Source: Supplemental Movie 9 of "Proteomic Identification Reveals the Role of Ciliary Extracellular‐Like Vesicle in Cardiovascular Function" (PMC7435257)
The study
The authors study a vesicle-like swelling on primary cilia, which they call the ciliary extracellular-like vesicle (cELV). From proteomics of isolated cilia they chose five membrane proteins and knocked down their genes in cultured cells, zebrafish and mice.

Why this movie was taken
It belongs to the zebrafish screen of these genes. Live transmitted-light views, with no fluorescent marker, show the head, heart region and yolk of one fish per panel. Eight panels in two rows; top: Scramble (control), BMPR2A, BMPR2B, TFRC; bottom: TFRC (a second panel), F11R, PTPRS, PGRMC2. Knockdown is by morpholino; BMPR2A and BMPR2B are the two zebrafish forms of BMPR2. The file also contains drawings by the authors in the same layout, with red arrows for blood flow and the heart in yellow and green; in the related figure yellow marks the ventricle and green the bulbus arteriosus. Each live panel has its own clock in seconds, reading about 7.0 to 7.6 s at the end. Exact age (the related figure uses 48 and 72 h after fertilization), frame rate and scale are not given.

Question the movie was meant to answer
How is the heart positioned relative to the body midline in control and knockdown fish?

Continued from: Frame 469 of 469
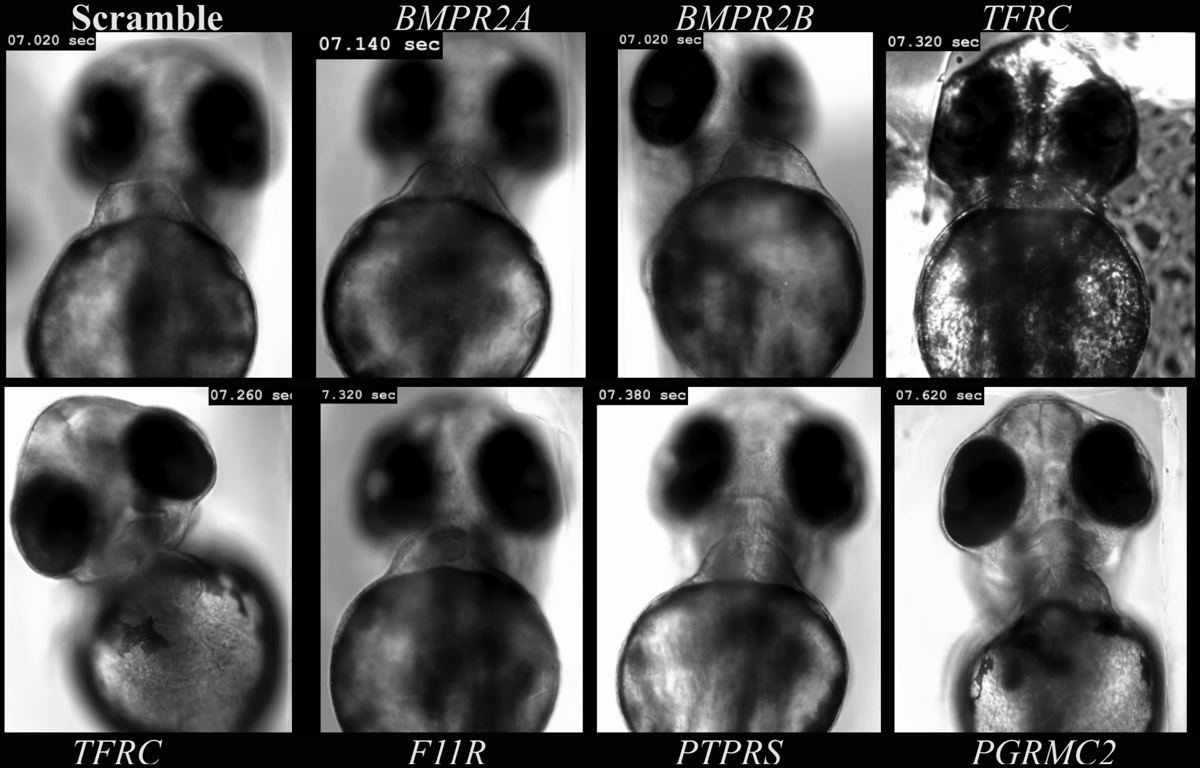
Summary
The zebrafish heart normally shifts off the midline and loops. In other work, cilia-driven flow in Kupffer's vesicle biases left-sided Nodal signalling, which guides this process. Until about frame 160 the movie shows only the authors' drawings: control, F11R and PTPRS "left"; both BMPR2 forms and one TFRC fish "right"; the other TFRC fish and PGRMC2 "middle". Living fish appear from frame 184 (PGRMC2, 0.000 s), and all eight are visible by frame 215. All have pigmented eyes, formed heads and rounded yolks, arguing against severe early arrest or gross dorsalization.

All eight hearts beat regularly: about 2.0 per second in the control and lower TFRC fish, 2.2 in F11R and PTPRS, 2.3 in BMPR2A, BMPR2B and PGRMC2, and 2.5 in the upper TFRC fish. In the control, F11R and BMPR2B, a lateral chamber fills slowly and empties abruptly as a rounder, more medial chamber widens and then contracts. These are probably atrium and ventricle. The pericardial outline hardly moves.

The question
The movie answers it partly. Relative to the line between the eyes, the beating tissue is centred to the viewer's left in the control and F11R (about 30% of the distance between the eyes), as drawn, and to the right in BMPR2B (about 60%, in a rolled fish). It lies near the midline in PGRMC2 and the lower TFRC fish, which fits "middle", but also in BMPR2A, PTPRS and the upper TFRC fish, where the drawings say "right", "left" and "right". Chamber order is better evidence: the probable ventricle lies to the viewer's right of the atrium in control, F11R and PTPRS, and to its left in BMPR2A and BMPR2B. That mirror arrangement supports reversal in the two BMPR2 fish. The loop could not be read in PGRMC2 or either TFRC fish. Each condition has one fish (TFRC two), and blood was not traced through any heart.

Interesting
First, BMPR2A and BMPR2B share the mirrored chamber order although only BMPR2B is clearly displaced. If chamber order rather than position is what reverses, looping may be affected more than the placing of the whole heart. I am fairly confident of the opposite order and less sure of the chamber names. Atrial and ventricular reporters, with *southpaw* expression, would test it. The control's probable atrium lies on the viewer's left, which is normal only if that is the fish's left; the drawn yellow "ventricle" occupies the same place and receives the inflow, so it may be the atrium.

Second, one TFRC heart is drawn right and the other middle. If real, this could mean randomised sidedness or variable knockdown, but both beat near the midline here. The upper TFRC fish also has dark pigment along the midline of its head that the others lack. It may be viewed from its back, which would swap apparent left and right relative to a fish viewed from the belly. Imaging the same fish from both sides with a myocardial reporter would settle it.

Third, PGRMC2 beats near the midline as two patches in opposite phases, side by side rather than strictly in line. A partly looped heart that failed to shift sideways would fit; a tilted normal heart is not excluded. A companion movie draws a PGRMC2-knockdown fish given *PGRMC2* mRNA as "left", so comparing chamber order in many rescued siblings would be a good test.

